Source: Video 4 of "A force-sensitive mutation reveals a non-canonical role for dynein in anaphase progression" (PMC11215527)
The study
The authors make missense mutations in the Drosophila Dynein heavy chain and examine their effects in flies, in embryos and on purified motors. One is S3372C, a serine-to-cysteine change in the microtubule-binding domain.

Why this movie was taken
To follow a checkpoint protein that dynein is known to carry away from kinetochores during mitosis. Live preblastoderm-cycle embryos express GFP-Rod (shown in grey). Rod is part of the RZZ complex, a kinetochore-associated adaptor linking dynein to spindle assembly checkpoint proteins. Microtubules and DNA are not shown. The movie opens with a title card giving the layout: control on the left, S3372C (embryo from a mutant mother) on the right. Each panel is a single focal plane from a spinning disk confocal microscope, at 0.5 frames/s (2 s apart). Timestamps are min:s; the last is 02:42 in both panels. Whether the two panels are aligned to the same mitotic stage is not stated. Scale bar 20 µm.

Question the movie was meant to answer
Where is GFP-Rod, and how does it move over time, in control and S3372C embryos during mitosis?

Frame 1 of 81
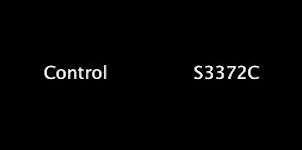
The system is the early Drosophila embryo, a syncytium in which nuclei share one cytoplasm and divide in rapid mitotic cycles, running on maternally supplied proteins. The dynein in the S3372C embryo therefore reflects its mother's genotype. Rod, with Zw10 and Zwilch, forms the RZZ complex on the outer kinetochore. From other work, RZZ helps recruit the checkpoint proteins Mad1 and Mad2, which delay anaphase, and, through the adaptor Spindly, it also recruits dynein. Once microtubules attach, dynein walks toward their minus ends and carries RZZ with its checkpoint cargo off the kinetochore toward the spindle poles. In fly cells this can appear as Rod streaming along kinetochore fibres, and this stripping helps silence the checkpoint.

S3372C alters the domain with which dynein grips the microtubule. GFP-Rod thus tests whether the mutant motor can still unload kinetochores. Impaired transport would predict Rod lingering at kinetochores or along the fibres, with less reaching the poles; intact transport would predict poleward streaming as in the control. Rod's position alone cannot separate a motor fault from a microtubule attachment fault.

This frame is only the title card naming the two genotypes, so neither embryo's mitotic stage nor Rod's location can yet be judged.

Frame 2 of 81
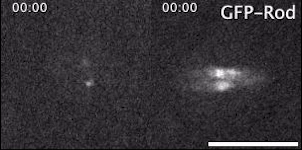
In the S3372C embryo, Rod is already loaded on a mitotic apparatus: bright clumps in two rows near the middle, probably grouped kinetochores, sit within a fainter haze that tapers away on both sides over roughly 20 µm. That spindle-like outline suggests some Rod lies along microtubules, running toward poles at either end. Mutant dynein may therefore be moving Rod off kinetochores, but one time point cannot distinguish moving cargo from Rod stalled on fibres or bound to the spindle without transport.

The control shows only one small focus and a fainter one about 4–5 µm away. A very faint, rounded haze surrounds them, without the taper of a spindle, so some diffuse Rod probably sits in the nuclear region. The foci may be a few kinetochores that have just begun recruiting Rod, or the last to retain it after stripping; a focal plane grazing the spindle would look similar. The two embryos may be at different stages, so the mutant's stronger signal is not yet evidence of Rod retention.

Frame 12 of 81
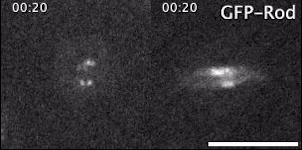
In the control embryo, kinetochores are gaining Rod. The one clear focus and its faint neighbour become about four brighter spots within 20 s, including a side-by-side pair about 1.5 µm apart that may be two sister kinetochores. This favours early loading over the earlier alternative of kinetochores retaining the last Rod after stripping, although chromosomes moving into the focal plane could add to it. From other work, cytoplasmic RZZ gains access to kinetochores around nuclear envelope breakdown, so the control is probably entering prometaphase. No fibre-like Rod is evident yet.

The S3372C spindle holds roughly the same arrangement. Rod remains concentrated in clumps near the equator, with fainter signal tapering toward both poles, and the kinetochores do not separate into anaphase sets. The clumps change shape, but no poleward stream can be followed. Steady signal could mean loading balances removal, or that little Rod is leaving. The mutant appears to be at a later stage, so brightness still cannot be compared between genotypes.

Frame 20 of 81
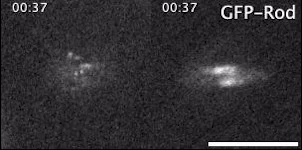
In the control, more kinetochores carry Rod and the chromosomes seem to be gaining attachments. About four spots become eight or more by 00:28–00:30. A neighbouring nucleus at the edge shows Rod spots at 00:24–00:28 too, as expected if nuclei enter mitosis nearly together. One outlying pair, probably sister kinetochores, then swings from lying across the spindle's apparent long axis to lying closer to it, widening from roughly 1.3 to 1.8 µm. That would fit sisters being captured from opposite poles and pulled, although chromosome tumbling is possible.

By 00:37 several spots have dimmed, one cluster has drawn out along that axis, and the faint rounded haze around them has brightened and lengthened to about 16 µm. Dynein may be starting to strip Rod onto kinetochore fibres, which would fit new attachments. However, no particle can be followed poleward, the haze was present before any fibres were evident, and kinetochores leaving the focal plane would also dim.

In S3372C, Rod stays in two equatorial clumps with a faint haze toward both poles, and no anaphase separation appears. The 17 s of stability suggests a sustained metaphase-like state, but does not reveal whether Rod is moving through it.

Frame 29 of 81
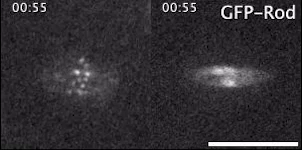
In the control, chromosomes are bi-orienting and gathering at the spindle equator while their kinetochores still carry Rod. By 00:49 two side-by-side pairs, probably sister kinetochores about 1.6–2 µm apart, lie along the spindle axis, as expected when opposite poles pull on them. By 00:55 about ten spots form a band roughly 7 µm long across that axis, flanked by a fainter haze spanning about 17 µm. The haze suggests some Rod is on the spindle, perhaps shed along fibres by dynein. The upper pair briefly draws out into a streak at 00:51, but no particle can be tracked poleward. Because bright kinetochores reappear, the dimming at 00:37 was probably focus or chromosome movement rather than lasting Rod removal.

In S3372C, Rod keeps its two equatorial clumps and spindle haze, without anaphase separation. The upper clump looks slightly more diffuse, but no more than its earlier fluctuations. Rod clearly reaches the mutant spindle, but whether it is moving or stalled there remains unresolved.

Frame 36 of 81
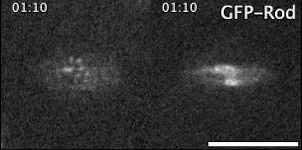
In the control, dynein is probably now carrying Rod off kinetochores along the fibres that hold them. At 00:59 two kinetochores grow tails toward the same pole. By 01:01 one tail has become a separate packet of Rod about 3.3 µm poleward of its kinetochore, having moved outward at roughly 0.6 µm/s, and it has almost faded by 01:03. That pace suits a motor better than simple diffusion, though one packet seen for two or three frames could also be a structure crossing the focal plane. At 01:10 another kinetochore draws out again into a streak about 2.5 µm long, and faint lines parallel to the spindle axis appear at 01:07. Of about ten spots, those in one half of the equatorial band fade into the haze by 01:05–01:10, perhaps partly through leaving focus, while two side-by-side pairs at the other end persist. The remaining pairs stay about 2 µm apart, so bi-oriented sisters are under tension but not yet in anaphase.

In S3372C, both equatorial clumps stay bright and the haze still tapers poleward, with no anaphase. Rod persists at mutant kinetochores, but this could reflect continued loading as well as poor removal.

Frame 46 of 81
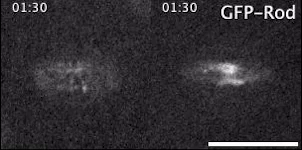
In the control, chromosomes have aligned into a metaphase plate, and Rod still appears to pass from kinetochores onto the spindle. By 01:24–01:26 the kinetochores form two facing columns, roughly 2–3 µm apart, around a dark gap probably filled by unlabelled chromatin, as expected for bi-oriented sisters. At 01:26 one kinetochore again stretches toward its pole, and by 01:28 a spot of Rod lies about 2.5 µm poleward of it, an outward step of roughly 0.8 µm/s. This second brief packet supports dynein-driven shedding along fibres, although neither can be followed to a pole. By 01:30 spots in one half have blurred into streaks along the spindle axis, and the haze spans about 20 µm. The sisters have not clearly separated into anaphase. Spots return in the half that had faded by 01:10, so that loss was not lasting; focus changes or reloading could explain it.

In S3372C, Rod stays concentrated at the equator more than 80 s after we first saw it, without anaphase. One clump tightens and the other elongates along the axis, with haze still reaching both poles. Persistent loading suits a metaphase delay with an active checkpoint, but its start was not seen and transport remains unresolved.

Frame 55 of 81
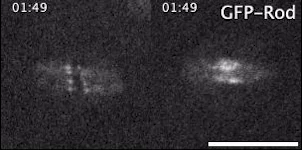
In the control, sister kinetochores are fully bi-oriented in metaphase and Rod is probably streaming from them along kinetochore fibres. From 01:36 they resolve into two facing columns around a clear dark gap, presumably the unlabelled chromatin. The gap widens from about 1.8–2.9 µm along the plate at 01:36 to about 2.5–3.6 µm at 01:49. A tilted plate could make the spacing uneven, but widening at both ends points to stretch between sisters or the start of separation; the sets have not yet moved poleward as in anaphase. Speckled signal fills the half-spindles by 01:45. At 01:49 bands of Rod run from kinetochores toward both poles for about 6–7 µm, strengthening the case for dynein-driven shedding, although no particle can be followed along them.

In S3372C, Rod remains in two broad equatorial clumps with haze tapering toward both poles, and no anaphase. Their shape varies without lasting loss, so a sustained checkpoint-active arrest remains plausible. Rod in the half-spindles suggests that its departure is not completely blocked, unless it simply pools there, and does not show how efficiently the mutant motor moves it.

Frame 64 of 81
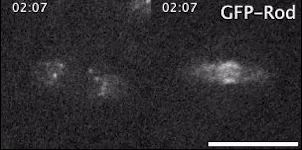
The control embryo enters anaphase, so any checkpoint restraint has presumably lifted, although checkpoint activity is not reported here. From other work, unperturbed fly embryos can divide without this checkpoint (PMC6027351), so anaphase alone does not prove that it was silenced. The sister kinetochore sets, about 2.5–3.6 µm apart at 01:49, separate steadily from about 01:51–01:57, and their centres lie roughly 10–11 µm apart by 02:07, so the widening gap at 01:49 may have been the first sign of separation. The outer limits of the Rod haze stay about 20 µm apart while the kinetochores close in on them, suggesting movement mainly toward the poles rather than spindle elongation. Each set becomes ragged, with some kinetochores lagging. Rod is still present on them, so anaphase does not require its complete removal. The fibre bands shrink into compact haze, as expected if kinetochore fibres shorten.

In S3372C, sisters still do not separate. The two equatorial clumps partly merge, and by 02:07 haze is somewhat stronger in one half-spindle, though earlier shape changes were similar. With anaphase now seen in the control, a prolonged metaphase is likelier in the mutant, but whether inefficient Rod removal causes it remains unresolved.

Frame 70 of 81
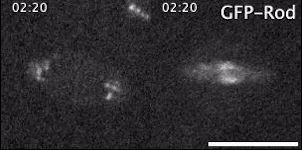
The control chromosomes are finishing their run to the poles. The sister kinetochore sets move from about 11 to 17 µm apart in 13 s, roughly 0.2 µm/s each, while the outer limits of the Rod haze shift outward only slightly, so most of the movement still looks like anaphase A. Trailing kinetochores mostly rejoin their sets, or fade, by 02:20. The sets become compact and their Rod spots look brighter again, through clustering, focus or renewed binding. Rod stays on separating kinetochores, as reported in other Drosophila work, so its presence alone does not hold anaphase back. A neighbouring row of Rod-positive kinetochores, about 5 µm long, comes into view at the edge, probably another anaphase set in the shared cytoplasm.

In S3372C, sisters remain together. The equatorial clumps separate again from their partial merger, so that was only a fluctuation, and haze still reaches both poles. Rod reaches the fibres, yet the metaphase-like state persists, its cause still unresolved.

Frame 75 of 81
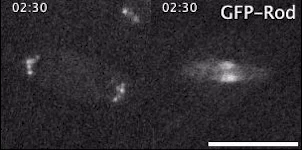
The control's sister chromosomes are now in late anaphase, and spindle elongation (anaphase B) has probably joined the run to the poles. The two kinetochore sets move from about 17 to 21 µm apart in 10 s, still roughly 0.2 µm/s each. That already matches the 20–22 µm span of the metaphase Rod haze, so the kinetochores are at about the former pole positions and shortening fibres alone can hardly carry them further. The fuzzy signal around each set fades and the kinetochores tighten into short, bent rows, consistent with fibres almost used up. Rod remains on them, while a very faint oval pool between the sets may be Rod left in the spindle region. The neighbouring row also shifts by about 2 µm, as expected if nearby nuclei divide nearly in step.

In S3372C, sisters stay together. Rod keeps its two equatorial clumps, somewhat more sharply defined by 02:30, with haze still tapering to both poles. The mutant therefore holds its metaphase-like state while the control covers most of anaphase, but Rod's rate of removal is still unmeasured.

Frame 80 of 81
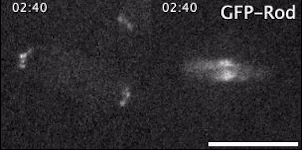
The control is still in late anaphase, and spindle elongation is probably now the main force carrying its chromosome sets apart. They move from about 21 to 24 µm apart in 10 s, roughly 0.16 µm/s each, perhaps a little slower than before and well beyond the metaphase spindle's span. Rod still marks each compact row, but the total signal falls by roughly a fifth at both poles and in the neighbouring row. Rod may be starting to leave as the embryo exits mitosis, though focus or bleaching could also explain this. The neighbouring row shifts another 2 µm or so, keeping pace with this division.

In S3372C, sisters have not separated. Both equatorial clumps persist, and the haze stays slightly stronger in one half-spindle, as it has since about 02:07. Over 160 s the control went from Rod loading to late anaphase while the mutant stayed metaphase-like with Rod on kinetochores and spindle. That fits a checkpoint-linked arrest and suggests that Rod's departure is not completely blocked, but whether the motor's transport is slowed remains unmeasured.

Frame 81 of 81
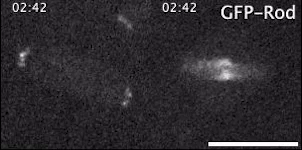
Neither embryo changes its mitotic state in these last 2 s. The control stays in late anaphase, with its two compact kinetochore rows still about 24–25 µm apart and still carrying Rod. Their dimming goes no further than frame-to-frame flicker, so the movie ends before showing whether Rod leaves at mitotic exit.

In S3372C, sisters remain unseparated and Rod still marks two equatorial clumps. The haze in one half-spindle is again the stronger and looks patchy near the upper clump. Those patches could be Rod moving along kinetochore fibres, but they cannot be followed between frames, and a tilted spindle would also make the halves unequal.

The mutant's metaphase-like state thus lasts throughout the recording, probably reflecting a checkpoint that is not silenced. About half of the spindle's Rod stays at the equator from start to finish, and the total falls by less than a tenth, so Rod is held in a near-steady state rather than progressively removed. Rod in the half-spindles makes a total failure of export unlikely, although diffuse Rod could also pool there. Slower transport, continued loading or faulty attachment remain possible; tracking particles and imaging microtubules and Mad2 would help separate them.

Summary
Rod, within the RZZ complex, loads onto kinetochores and links checkpoint proteins to dynein. From other work, dynein strips this cargo poleward along kinetochore fibres after attachment, helping to permit anaphase.

In the control, kinetochores gain Rod over the first 20–30 s and gather into an equatorial band by 00:55. By 01:24–01:36, probable sister kinetochores face each other in two columns. Brief packets of Rod leave kinetochores toward a pole (01:01, 01:28), and Rod extends into the half-spindles, most clearly at 01:49, probably reflecting shedding along fibres. Sisters separate from about 01:51–01:57, first mainly by moving toward the poles, then probably with added spindle elongation. They are 17 µm apart at 02:20 and 24–25 µm apart at 02:42, still carrying Rod.

In S3372C, Rod is already concentrated at the equator in the first image, with fainter signal tapering toward both poles. The clumps fluctuate, but sisters never separate, and about half of the spindle's Rod stays at the equator throughout. This fits the study's other movies: 57 of 60 fifteen-minute recordings of marked S3372C embryos showed no progression of metaphase. The state probably reflects a checkpoint that stays active, although checkpoint activity was not measured. From other work, depleting Spindly, which recruits dynein to RZZ, also arrests early fly embryos in metaphase (PMC6027351).

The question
The movie answers this partly. It shows clearly where Rod is. Control Rod goes from kinetochore spots (00:37) to kinetochores plus half-spindles (01:30, 01:49), then to separating kinetochores (02:07–02:42). Mutant Rod occupies equatorial clumps and both half-spindles throughout (00:37, 01:30, 02:20, 02:42).

How Rod moves is less clear. Two control packets step poleward at roughly 0.6–0.8 µm/s and, with the streaks and fibre bands, support streaming, but each lasts only two or three frames. No packet could be tracked in the mutant, where blurred signal would hide it. Mutant Rod in the half-spindles makes complete failure of export unlikely, without showing whether transport is normal, slowed or stalled; a faint haze surrounds control kinetochores even before fibres are evident, so haze alone is weak evidence. With one embryo of each genotype, unmatched stages and no microtubule marker, persistent mutant signal cannot by itself be assigned to defective removal.

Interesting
1. Control kinetochore spots are about one and a half times sharper in anaphase (02:20) than in late metaphase (01:30), yet total Rod in the spindle region falls by about a fifth. Clustering of kinetochores therefore explains the brightening better than a net gain of Rod. I am fairly sure of the measurement, less sure of the cause, because focus changes too. Z-stacks and photobleaching recovery would test this.

2. In a companion movie of GFP-tagged dynein light intermediate chain, dynein stays conspicuous on S3372C kinetochores and nearby fibre-like streaks for over six minutes, while control kinetochores show it only transiently. Persistent Rod here may therefore reflect kinetochores that keep holding both motor and cargo, either because removal is poor or because attachment never satisfies the checkpoint. My confidence is moderate. The mutant Rod outline looks narrower (about 7 against 10 µm), but companion mutant spindles are not consistently narrow. Imaging Rod and dynein together would help.

3. Mutant Rod haze is modestly stronger in one half-spindle from about 02:07 to 02:42. This could mean uneven attachment or transport, but a tilted spindle is equally plausible. My confidence is low. Volumetric imaging, faster particle tracking and a Mad2 marker could separate these. Mad2 removal would test whether the checkpoint sustains the arrest, and is practical because flies lacking Mad2 divide nearly normally (PMC6027351).

